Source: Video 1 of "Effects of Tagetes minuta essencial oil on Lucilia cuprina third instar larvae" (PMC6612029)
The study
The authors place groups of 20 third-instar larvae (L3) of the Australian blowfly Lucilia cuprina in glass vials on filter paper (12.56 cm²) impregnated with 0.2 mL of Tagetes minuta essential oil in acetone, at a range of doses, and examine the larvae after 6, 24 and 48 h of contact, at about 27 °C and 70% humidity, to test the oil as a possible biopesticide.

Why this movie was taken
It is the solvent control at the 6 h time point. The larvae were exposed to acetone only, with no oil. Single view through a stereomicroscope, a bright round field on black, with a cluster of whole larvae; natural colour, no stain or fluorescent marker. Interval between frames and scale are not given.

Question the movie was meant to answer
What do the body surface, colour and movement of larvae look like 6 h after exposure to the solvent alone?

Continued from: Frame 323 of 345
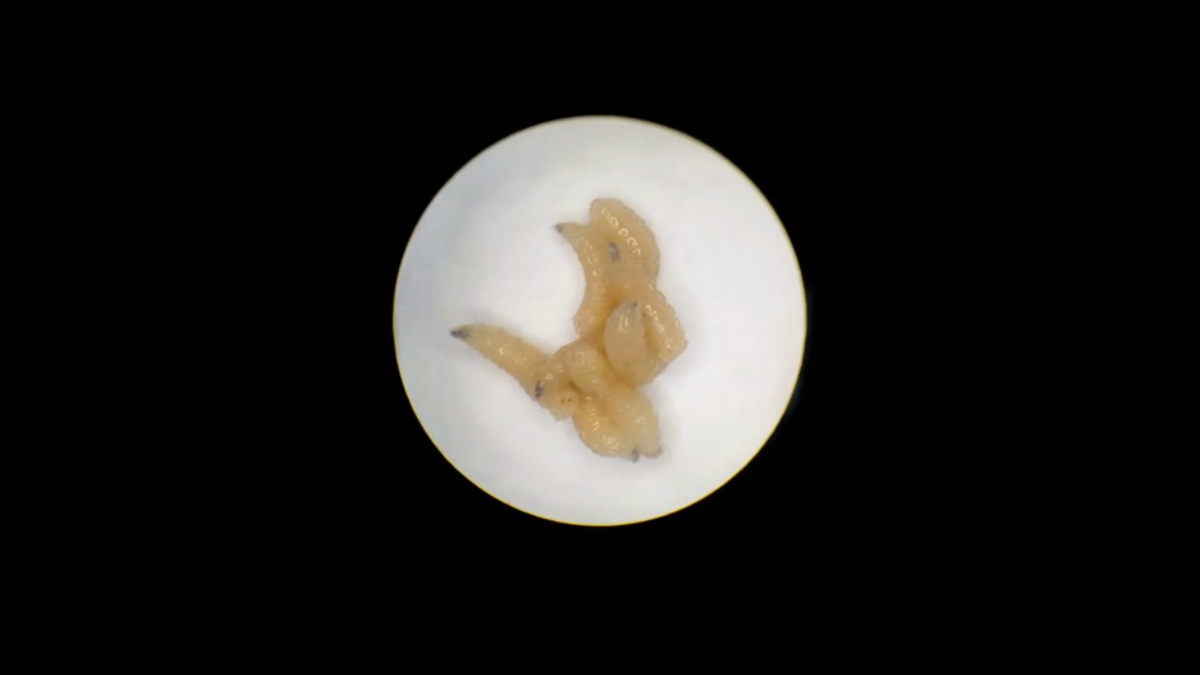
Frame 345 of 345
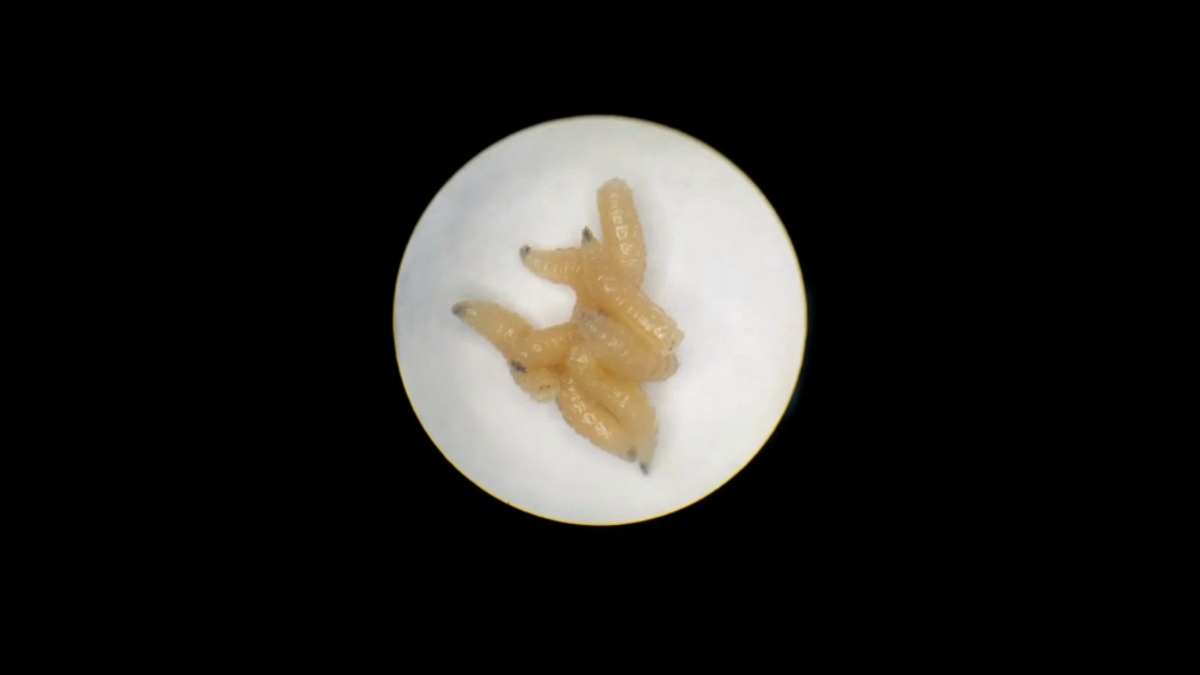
The larvae stay vigorous to the last frame, and the middle one makes another full reversal. It first reaches with its hooks out across its neighbour's rear, pulls them into a clear bulb as it turns, then swings to the opposite side and lies blunt over the pile. Retractor muscles probably shorten the front before flank muscles redirect it. The crosswise larva straightens, drives its hooks outward, then curls down again. The upright edge larva shortens and blunts before re-extending, while the uppermost larva relaxes from a curve into a nearly straight rod.

The larva lying across the others everts its hooks upward, and its two spiracle dots return within the ragged fringe. This supports a rear that had rolled out of view, surrounded by fleshy papillae. A grey spindle opens and closes between the lower bodies, probably a shaded gap rather than a lesion.

Reversible movement and pale, plump cuticle persist, so this clip shows no obvious acetone damage at 6 h, though it cannot exclude subtle effects.

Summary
Third-instar maggots move as muscular, fluid-filled tubes: segmental muscles squeeze haemolymph against a soft cuticle, and pressure probably pushes the head out while retractor muscles pull it in. From frame 1 to frame 20 the larvae proved alive, shortening and widening, then lengthening and narrowing. Through frames 43–143 they cast their heads from side to side, often withdrawing the mouthparts, re-aiming and extending again, but sometimes turning with hooks out (frames 62, 101). Dark rods seen through the clear front wall fit the cephalopharyngeal skeleton (frames 62–107). The lowest larva shortened by frame 127, kept its mouthparts drawn in and stayed nearly still, then everted its hooks near frame 234. Several touching larvae withdrew almost together between frames 130 and 138, then recovered on different schedules by frame 160. More turns with hooks out followed at frames 250–314, and frame 295 placed hooks and paired spiracles at opposite ends of the yellow-patched larva. Vigorous reaching continued to frame 345. The group stayed clustered, and much of its late drift was shared with the substrate. Only frame numbers are available, and every third picture between about frames 63 and 201 repeats the one before, so no speeds can be given.

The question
Six hours after solvent alone, larvae look plump, moist and cream-coloured, with translucent fronts and visible segmental folds. Dark colour is confined mainly to mouthparts and small spiracle dots (frames 107, 237, 295, 345), and average body lightness at the end matches the start. Several larvae bend to both sides, extend and retract repeatedly without obvious weakening (frames 20–127, 199, 314–345). The movie answers clearly for general appearance and active movement, if it is indeed the 6 h control. No label confirms this, and the four-panel clip among the paper's movies uses a different one as its first panel, so it does not settle the point. The movie answers only partly for the surface in detail, because bodies overlap and resolution is low, and for locomotion, because little independent crawling is visible. About eight larvae are in view, not a whole group of 20. It contains no untreated larvae, so subtle acetone effects cannot be excluded.

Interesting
First, larvae turn either with the mouthparts withdrawn (frames 143, 323) or with hooks exposed (frames 62, 101, 250, 314). At least three larvae used the second way. Head eversion and body bending may therefore be controlled separately. I am fairly confident of the behaviour but not of the control. Isolated larvae could be filmed at known speed while muscle activity is recorded.

Second, touching larvae withdrew nearly together between frames 130 and 138. In *Drosophila* larvae, gentle touch at the front causes quick withdrawal, a brief hesitation and head swings (PMC3514245), so contact could pass a withdrawal response through the cluster. Vibration or chance is equally possible, and two larvae not visibly touching also matched near frames 307–314. Confidence is low. Single larvae, touching groups and separated groups could be compared under controlled touch and vibration.

Third, the lowest head stayed blunt and nearly still for about 100 frames before everting its hooks (frames 127–234). Rest may be part of normal searching, so stillness could be misread as paralysis in oil-treated larvae. I am confident of the resumption but unsure of its cause. Pause lengths in marked larvae could be measured, followed by a gentle touch test.

